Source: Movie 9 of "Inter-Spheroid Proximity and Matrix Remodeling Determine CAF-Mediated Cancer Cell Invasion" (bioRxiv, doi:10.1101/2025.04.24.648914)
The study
The authors embed spheroids of the human luminal breast cancer line MCF7 and of immortalised human breast CAFs (19TT) in a 3 mg/ml collagen-I gel and film them by confocal microscopy, with and without the broad-spectrum matrix metalloproteinase inhibitor batimastat (BB-94, 30 µM).

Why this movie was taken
It appears to belong to the two-spheroid inhibitor experiment. The supplementary list calls Movie 9 a mixed (hetero)spheroid with BB-94, but the frames show two separate spheroids, and the text pairs Movies 8 and 9 as the inhibitor and vehicle-control conditions. Vehicle control is therefore likely, but the treatment is not certain. Red/orange: MCF7 cells (mCherry). White: 19TT CAFs (H2B-GFP, nuclei). Green: collagen, imaged by reflection. Images were generally taken every 2 h and the listed duration is 48 h, but this file has only 15 frames and no clock, so its frame interval is uncertain. The scale bar has no printed length.

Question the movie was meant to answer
How do the MCF7 spheroid, the CAFs and the surrounding collagen change over time under this condition?

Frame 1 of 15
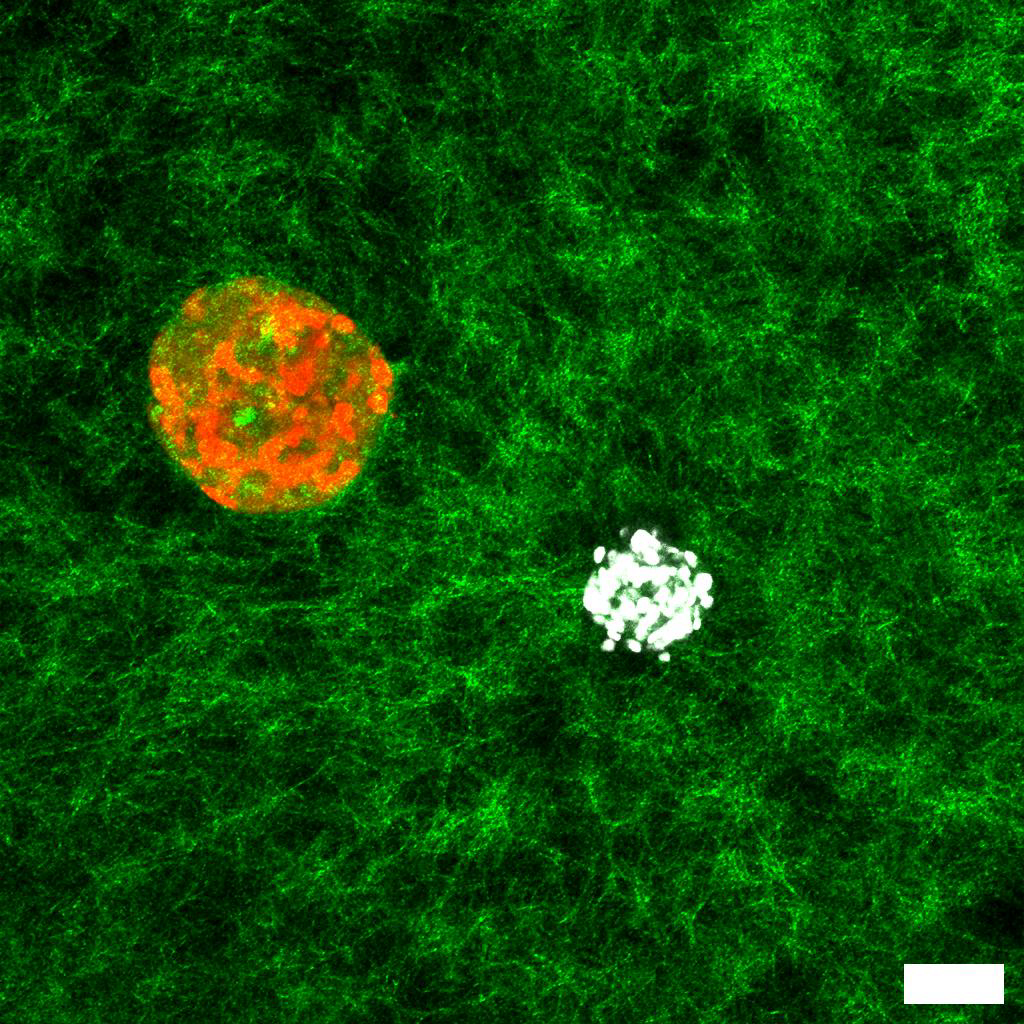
Two cell communities share a collagen-I gel here: a spheroid of MCF7 luminal cancer cells and, a short distance away, a smaller spheroid of 19TT CAFs. MCF7 cells are epithelial, normally held together by E-cadherin junctions, and invade collagen poorly on their own. CAFs are mesenchymal and contractile; in other gels they pull fibres into aligned bundles through integrins and actomyosin, and use matrix metalloproteinases, notably MT1-MMP, to cut paths through dense matrix. The experiment asks whether CAFs leave their spheroid, remodel the collagen and reach or alter the cancer cells, and how far this needs proteolysis. The treatment cannot be read from this frame. In the study's two-spheroid films with no inhibitor listed, CAFs open a large collagen-free cavity, so whether one forms here will be a useful clue to MMP activity.

At the start neither population has clearly invaded. The MCF7 cells form a cohesive ball with a smooth boundary, their mCherry level varying from cell to cell. The CAF nuclei are tightly packed, with only a few sitting loosely at the rim; because H2B-GFP marks nuclei alone, protrusions already probing the gel would go unseen. The collagen is a mostly disordered mesh, although some fibres run toward the CAF spheroid's flank, which could be early traction or simply gel casting. Reflection inside the MCF7 spheroid probably comes largely from the cells themselves, so it is not evidence of internal collagen.

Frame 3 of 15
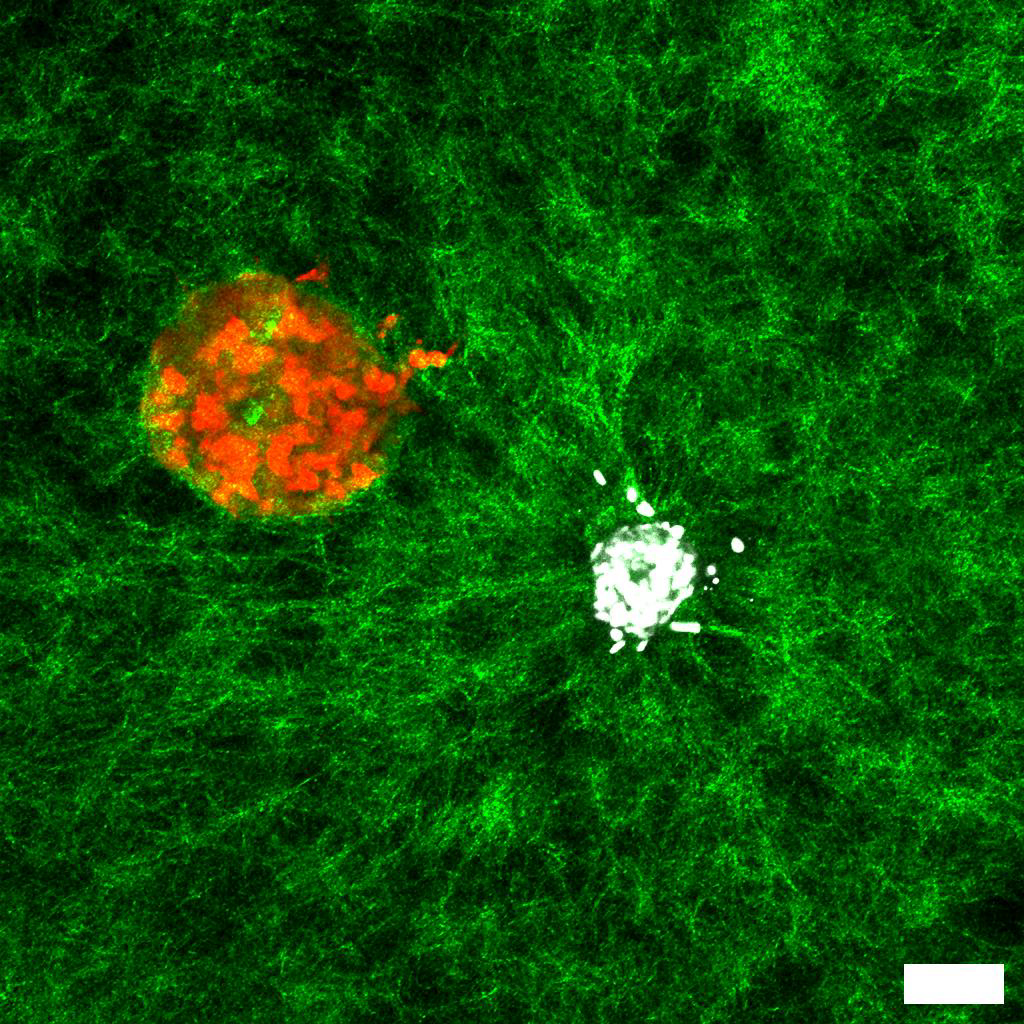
The CAFs have begun pulling on the gel and leaving their spheroid. One nucleus sits just outside it by frame 2, and several by frame 3, some elongated and pointing outward as expected when a cell polarises along fibres. Collagen that was disordered now converges on the spheroid in radial bundles, the clearest beside escaping nuclei, while the CAF core looks slightly more compact. Because these bundles are new, they support actomyosin traction better than the fibres noted at the start. Traction alone can align collagen, so this does not tell us whether MMPs are active.

The MCF7 cells also break their smooth boundary early. A short strand protrudes from the flank nearer the CAFs by frame 2, then lengthens, and other small projections follow by frame 3. No CAF nucleus has reached them, so direct leading by CAFs looks unlikely, though unlabelled protrusions could extend further. Secreted factors, tension through the collagen or intrinsic MCF7 motility could explain it; the strand does not point straight at the CAFs.

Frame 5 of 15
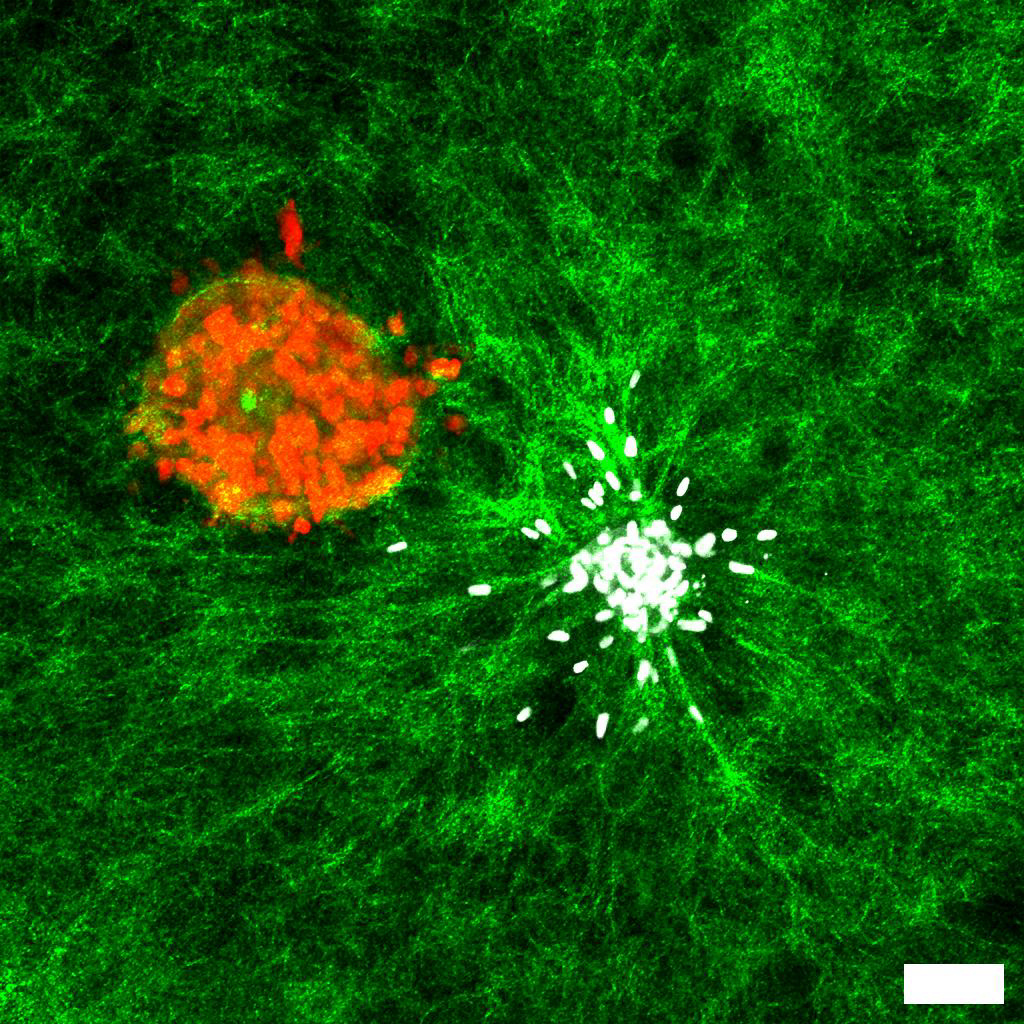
The CAFs have moved from a first few escapees to mass dispersal. In frame 4 they leave mainly along the collagen bundle that formed earlier, several nuclei in file, as expected if aligned fibres guide them. By frame 5 elongated nuclei radiate on all sides. The core itself stays dense and about as compact as before, so the leavers probably come from its surface or from nuclei stacked in depth. Emigration explains the spread better than division over so few frames.

The collagen thickens most around the earlier bundle and, next, among the CAFs on the side facing the MCF7 spheroid, consistent with many cells hauling fibres inward. Darker pockets nearby could be cleared by proteolysis or simply emptied by pulling. Escape itself does not report MMP activity: in the study's film of CAFs listed as batimastat-treated, nuclei also leave along radial bundles.

One CAF nucleus now lies close to the MCF7 rim, without visible contact. The MCF7 flank strand has barely advanced and looks broken into rounded groups, while another strand extends away from the CAFs and small projections appear around much of the rim. This spread argues against CAF-led invasion so far; diffusible signals or intrinsic motility remain possible.

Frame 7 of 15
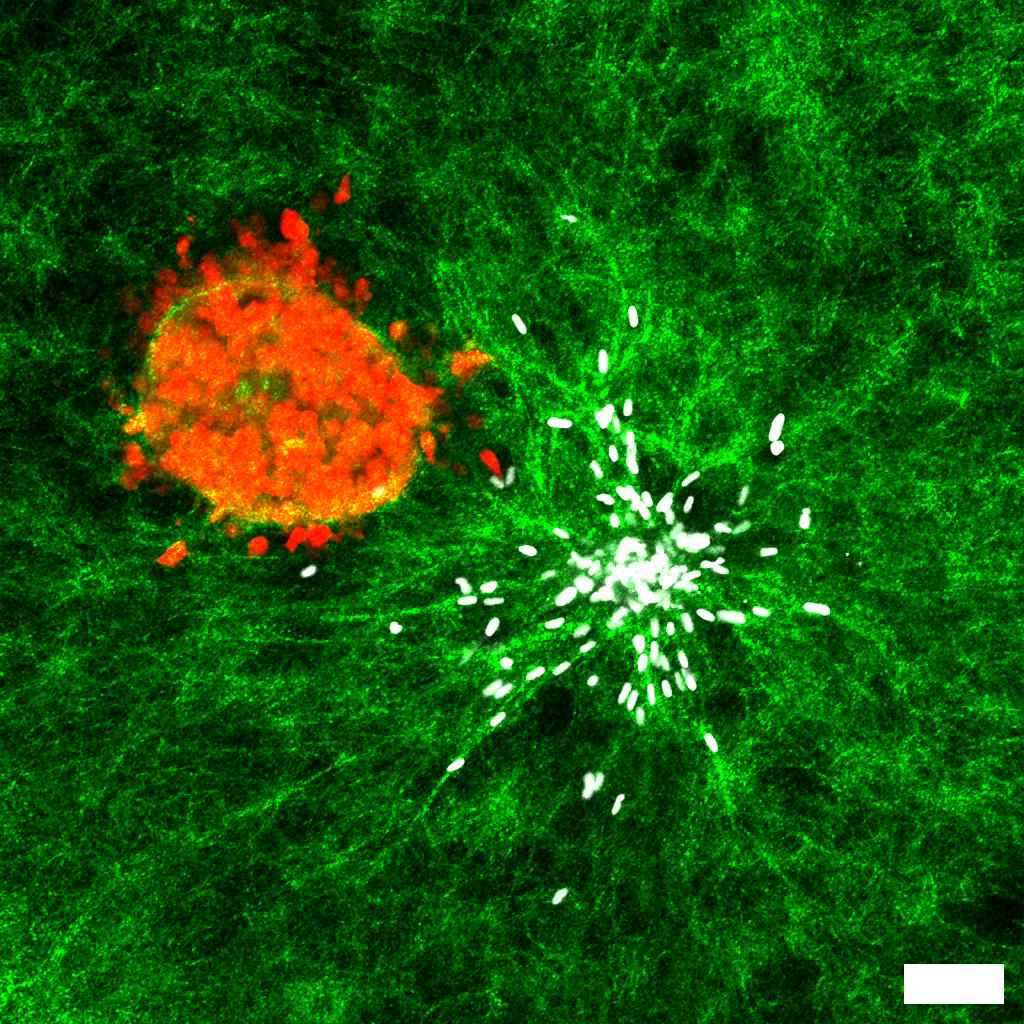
The CAF spheroid now comes apart, and its cells reach the cancer cells. The dense core shrinks to roughly half its frame 5 area as elongated nuclei stream outward in files, several along existing collagen tracks; the leading nuclei advance about three nuclear lengths per frame. Emigration still accounts for most of this, though a few close nuclear pairs could be recent divisions. The dense collagen facing the MCF7 spheroid dims and opens into narrower tracks, perhaps because traction spreads out as cells disperse, or because fibres are being cut; reflection cannot separate these.

In the gap, CAF nuclei approach by frame 6, and by frame 7 two lie against an elongated MCF7 cell, the first likely contact. Another CAF skirts the spheroid rather than entering. A pale spot just inside the rim may be a CAF nucleus, but could be overlap in depth.

The MCF7 cells loosen around much of the rim, with some apparently detached. The loose fringe is most abundant on a flank turned obliquely away from the CAFs, where none is close, while the side directly opposite them has advanced least and the main body bulges toward them. CAF contact therefore cannot explain most of the loose fringe; local guidance near the CAFs remains possible.

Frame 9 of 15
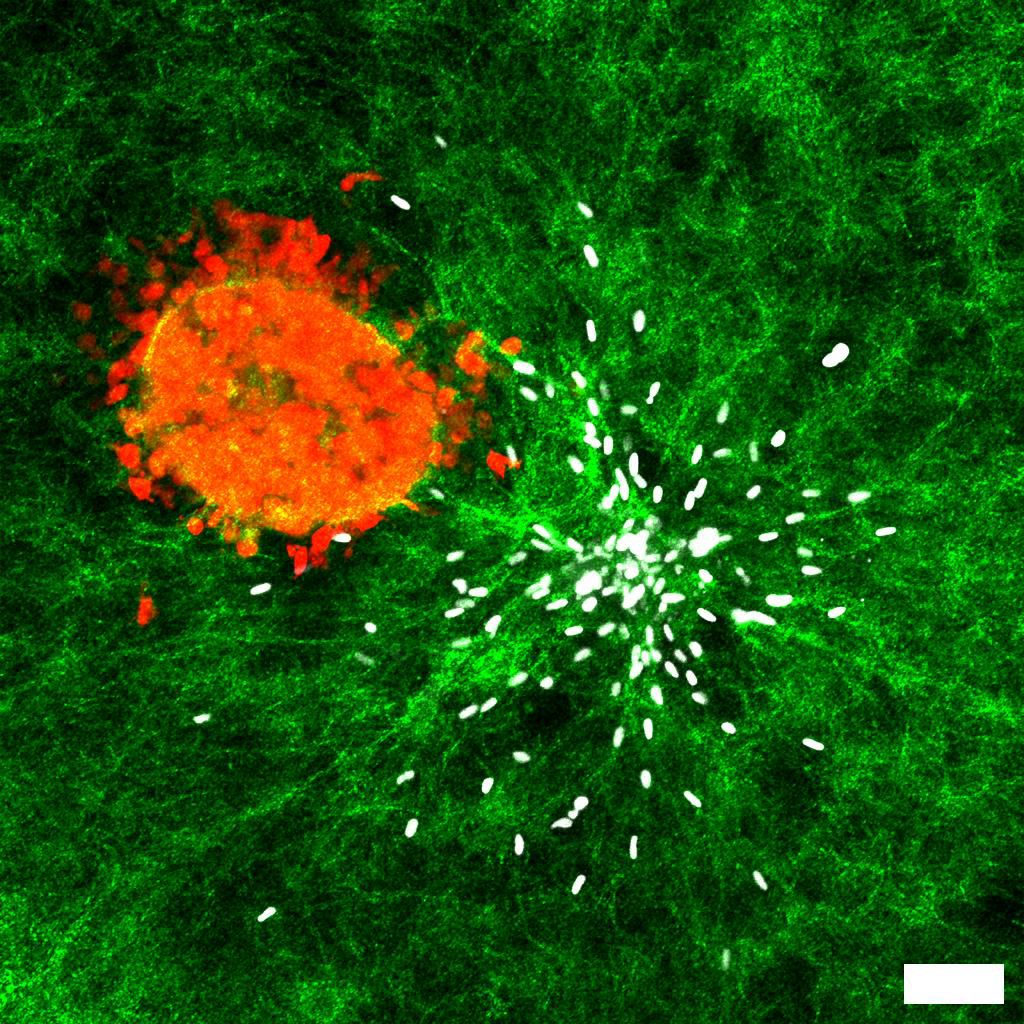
The CAFs are shifting from radial escape to broad dispersal, and they now mingle with the loosening MCF7 border. Their core is reduced to a sparse cluster while well-spaced nuclei spread through the gel. Several reach the cancer spheroid's near flank, one overlaps an MCF7 protrusion, and others pass along its sides. The two nuclei touching the elongated MCF7 cell leave by frame 8 and another sits beside it by frame 9, while that cell barely moves: CAF encounters look brief here and do not tow it.

MCF7 outgrowth thickens around much of the rim, advancing about as far on the flank turned obliquely away from the CAFs as on the side facing them. One detached cell moves outward with no CAF nucleus touching it, favouring intrinsic motility or diffusible cues.

Long collagen tracks fade while shorter dense patches brighten near the core, including toward MCF7, so the earlier dimming was not lasting loss; traction is probably being redistributed, with cleavage unresolved. The pale spot inside the rim is gone, and a similar nucleus lies just outside, so sustained CAF entry is unsupported.

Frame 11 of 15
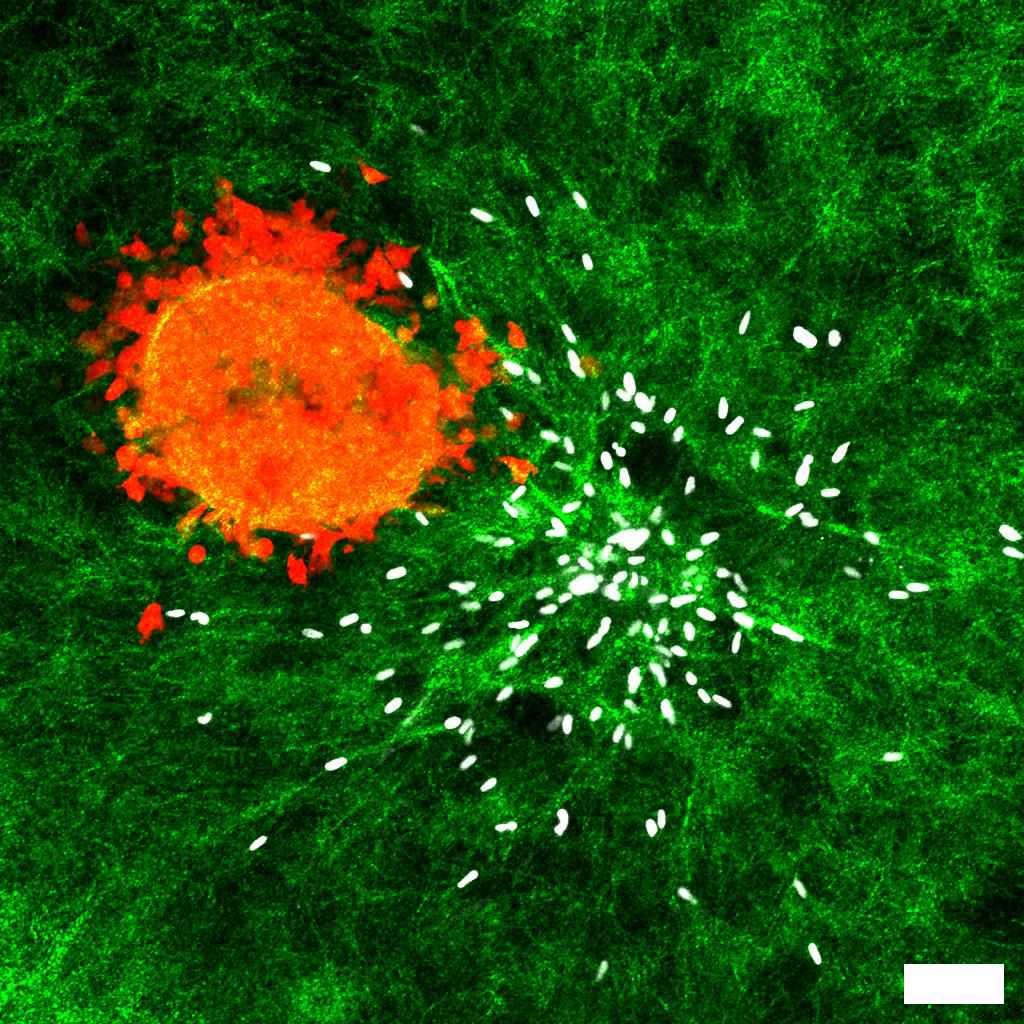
The CAFs keep dispersing, and their files now reach around the cancer spheroid as their own core thins further. They pass MCF7 cells without visibly carrying them. One CAF nucleus apparently moves past the detached cell beyond the far rim, which stays nearly in place and shortens. On the spheroid's other side, two nuclei approach another detached cell that also barely moves. They appear where a single nucleus was, so division is plausible, as is arrival from another depth.

MCF7 outgrowth still thickens, and a new cluster forms on a flank where a CAF nucleus later touches it. An mCherry-positive cell sharpens beside CAF nuclei in the gap; it may have moved there, risen into focus or be a CAF carrying engulfed cancer material.

The collagen is reorganised again: a bundle brightens near the MCF7 flank while older dense patches fade. A pocket beside the CAF core widens and persists. It stays far smaller than the cavities CAFs open in the study's two-spheroid films with no inhibitor listed, so sustained pulling could open it and it is weak evidence for cleavage.

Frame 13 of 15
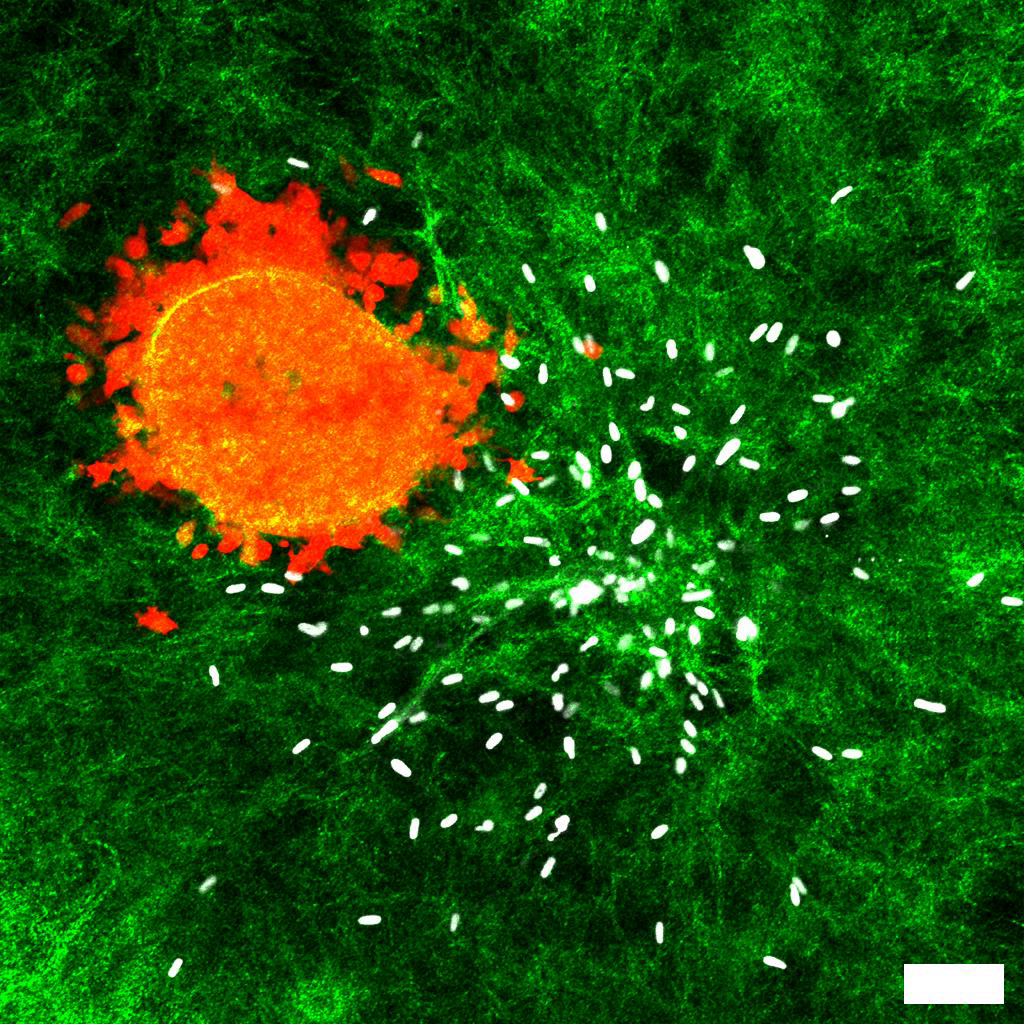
The MCF7 outgrowth now looks more like a cohesive sheet than a fringe of scattering cells. Separate groups merge into broad lobes, most clearly on the flank turned obliquely away from the CAFs, while a cluster on the near flank rejoins the spheroid body. Retained E-cadherin adhesion, spreading and division could all contribute. Detached cells hardly move: the isolated one has a CAF nucleus beside it at frame 12, but by frame 13 nearby CAF nuclei lie back toward the spheroid and the cell has only changed shape.

The CAF core shrinks to a few clumps as nuclei disperse widely. The mCherry-positive cell in the gap has a CAF nucleus beside it at both frames. CAFs move far enough between frames for these to be different nuclei, so a passing neighbour, overlap in depth, a stable pair or a CAF carrying engulfed material all remain possible.

The collagen bundle by the MCF7 flank persists and branches, suggesting sustained tension. The CAF-side pocket shrinks and partly refills, so fibre displacement could account for it without cleavage.

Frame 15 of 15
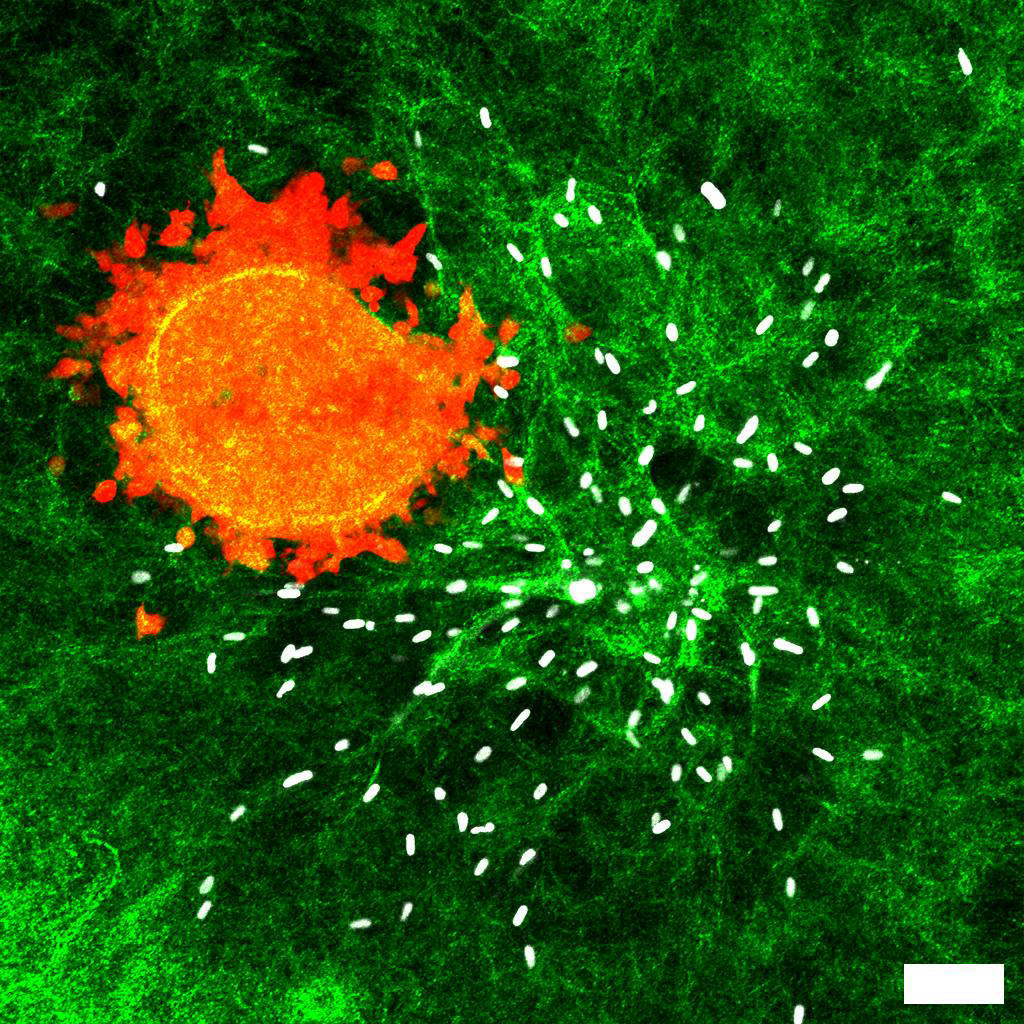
By the end the CAFs have become a dispersed network in the gel, with one compact clump and a few loose nuclei left of their core; others near the field edge and one beyond the cancer spheroid's far side. They are still remodelling collagen: a new bundle links the old core to an mCherry-positive cell at the near MCF7 flank, where a CAF nucleus overlaps that cell. The older flank bundle thins, so tension probably shifts with the cells. A rounded pocket beside the core reopens; cleavage or pulling could explain it.

MCF7 outgrowth stays short, about one scale bar at most, and mostly attached. Some lobes sharpen into points, including one near a CAF nucleus and the thinned bundle, suggesting local guidance, but others sharpen elsewhere. The mCherry-positive cell farther out in the gap loses its adjacent CAF nucleus, which weakens the idea of a stable pair or a CAF carrying engulfed material.

Wide dispersal does not identify the treatment, because CAFs listed as batimastat-treated also disperse. The missing cavity says more: in the study's two-spheroid films with no inhibitor listed, far fewer visible CAF nuclei clear large areas of collagen, whereas well over a hundred here leave the mesh largely intact. Suppressed MMP activity is therefore likelier than active MMPs, though not proven.

